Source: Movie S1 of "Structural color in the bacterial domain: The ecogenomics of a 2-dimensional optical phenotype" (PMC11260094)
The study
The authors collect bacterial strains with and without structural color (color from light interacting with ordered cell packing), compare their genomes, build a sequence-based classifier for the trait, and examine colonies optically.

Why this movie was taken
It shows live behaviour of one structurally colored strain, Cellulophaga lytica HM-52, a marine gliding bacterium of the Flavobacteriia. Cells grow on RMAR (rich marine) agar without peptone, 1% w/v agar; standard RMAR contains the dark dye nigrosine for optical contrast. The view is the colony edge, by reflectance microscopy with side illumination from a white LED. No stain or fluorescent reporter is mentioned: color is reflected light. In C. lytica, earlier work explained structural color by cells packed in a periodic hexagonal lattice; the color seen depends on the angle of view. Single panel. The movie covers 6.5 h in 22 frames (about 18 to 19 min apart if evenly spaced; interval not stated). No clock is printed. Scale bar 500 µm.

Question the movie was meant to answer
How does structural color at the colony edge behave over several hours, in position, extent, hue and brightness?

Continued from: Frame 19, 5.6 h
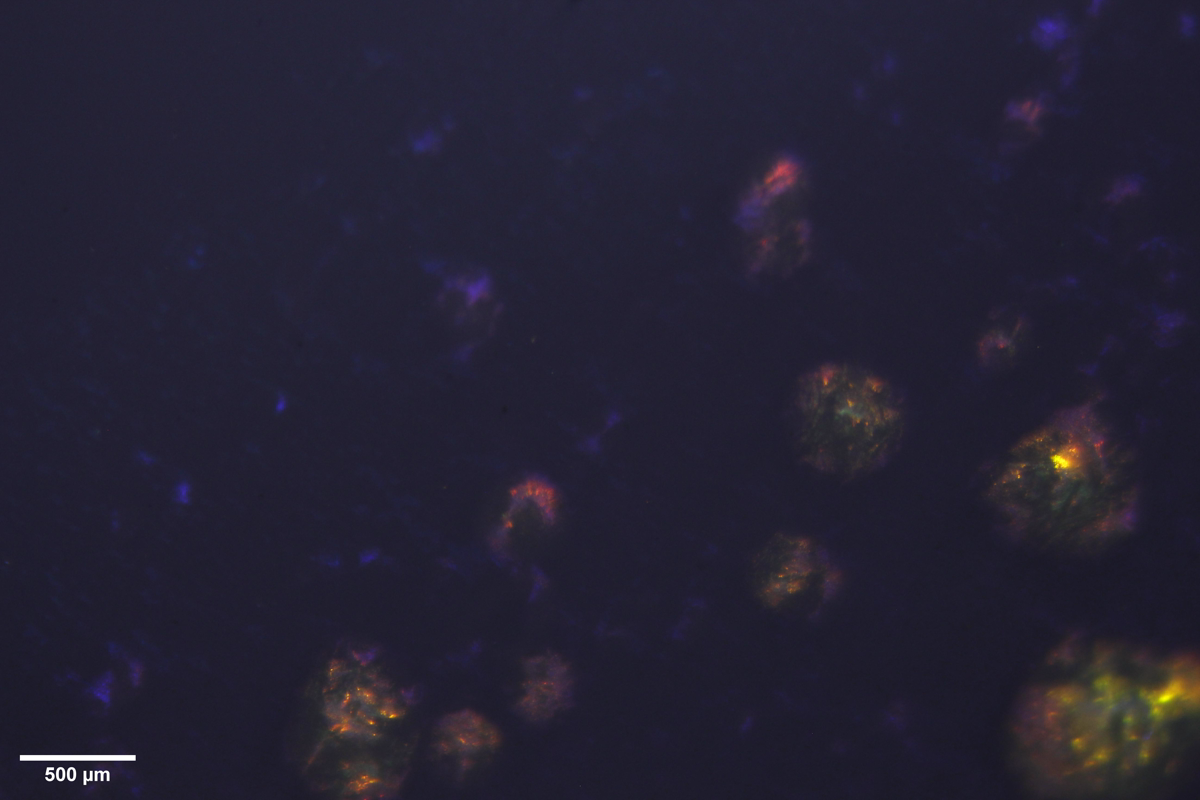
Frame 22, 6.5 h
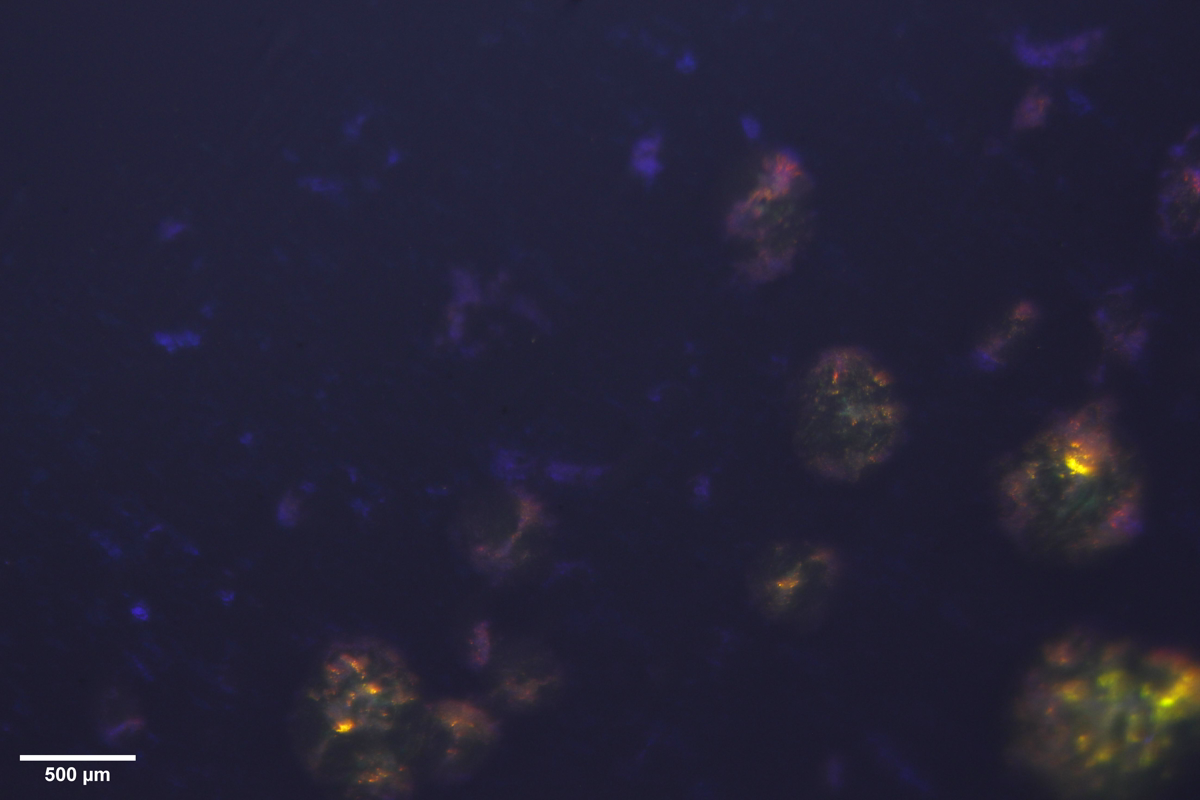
The two young clusters that shifted to longer wavelengths are now both rounded patches, though unequally bright. Beyond the upper patch, the streak and loosened clump join into one oval about 600 µm long with mid-wavelength specks inside, resembling older patches. The arc fills in within about 18 min, then gives way to a dim disc about 400 µm across, wider than before and crossed by one long-wavelength strand. The disc and its waisted band were already visible at 5.0 h, so the patch has not dispersed. Most of its cells are probably tilted away from the light, with only a favourable sector reflecting, although some disordering is possible.

The oldest patches stay in place while their domains rearrange. The upper patch lengthens to about 600 µm, and the merged mass keeps its bright junction but loses specks on the flank facing the sparse field. In the small patch below, bright light narrows to a streak across a disc that keeps its outline, so this is probably loss of suitable angle or order rather than of cells. Two patches near the lower edge have come into contact.

Farther out, short-wavelength foci become more numerous but still turn over between frames, and the new outer cluster loosens again after strengthening. The limit of visible foci now lies about 1.5 mm beyond its starting position. Gliding cells are probably still extending the thin layer and aligning within it, with lasting order in discrete patches behind a sparse, advancing zone.

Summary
*Cellulophaga lytica* cells glide and, in earlier work, pack into hexagonal lattices (PMC4730217) whose spacing and tilt set the reflected wavelength. Here the visible order has two lifetimes. Small short-wavelength foci appear and vanish within about 18 min, probably as gliding cells gather, align and disperse. Larger rounded patches persist for hours while their internal domains rearrange.

At 0.0 h, one bright long-wavelength patch and two weak mixed patches stand among faint strands, and very faint foci give out roughly 1.5 mm outward of the upper patch. By 1.5 h, clumps consolidate into a rounded patch about 400 µm across, and by 2.5 h others follow. At 3.4 h, several patches coexist, some young clusters have dispersed, and the limit of foci has moved outward. By 5.0 h, two neighbours have fused into a mass about 700 µm across and the small patch below the upper one has shifted about 150 µm. By 6.5 h, two young clusters have become an oval patch and a dim disc, and the outermost foci lie about 1.5 mm beyond their starting limit. Recruitment, realignment and mound growth probably all contribute, but single cells are not resolved.

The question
In position, the largest patches stay nearly fixed and some smaller ones shift. The outer limit of short-wavelength foci is nearly still for the first 1.5 to 2 h, then moves outward in steps, about 1.5 mm in all (roughly 250 µm/h on average). In extent, countable reflecting spots rise from about 50 to 140, and reflecting area from about 5 to 12% of the view, through new foci, enlargement and fusion. The advance is a sparse zone of foci followed by rounded patches, not a solid band. In hue, patches usually start at short wavelengths, gain long-wavelength light and later mid-wavelength light: the ratio of short to long in the upper patch falls about fourfold from 0.6 to 6.5 h, and that of long to mid in the large patch falls from about 1.7 to 1.2. Brightness fluctuates locally: the merged patch brightens at its junction (5.0, 6.5 h) while others dim or recover. Focus changed near 2.2 h and lighting slightly near 5.6 h, so domain changes at those steps are less certain. One view cannot separate spacing, tilt and thickness, and cells too thin or disordered to reflect may lie beyond the last foci.

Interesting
1. Short-wavelength foci lead outward and lasting patches form behind them; at 5.6 h a cluster gathered where the outermost foci had been at the start. This could be a thin layer advancing and then stacking. In another *C. lytica* strain, a first layer without colour came before the glitter, and several layers seemed needed for long wavelengths (PMC3531331). I am confident of the advance, less so that it equals the colony edge. Test: image faster with thickness mapping and a transmitted-light view of the edge, and compare gliding mutants.

2. Young patches often show two bright wedges meeting at the centre of a dim disc, and larger short-wavelength clusters tend to lie along one axis that the tiny foci do not share. Rods curving around a centre under a fixed lamp would do this, perhaps in vortices like those at another flavobacterium's colony edge (PMC12758843). I am fairly confident of the pattern; the vortex is a guess. Test: rotate the lamp, which should turn the wedges, and film at one frame per second.

3. Hue lengthens and then moves to mid wavelengths as patches age. Doming, spacing or cell width could cause it; in another *C. lytica* strain, long-wavelength regions had wider cells than mid-wavelength ones (PMC10425352). I am confident of the trend, unsure of the cause. Test: angle-resolved spectra with height profiles and cell-width measurements on the same patches.

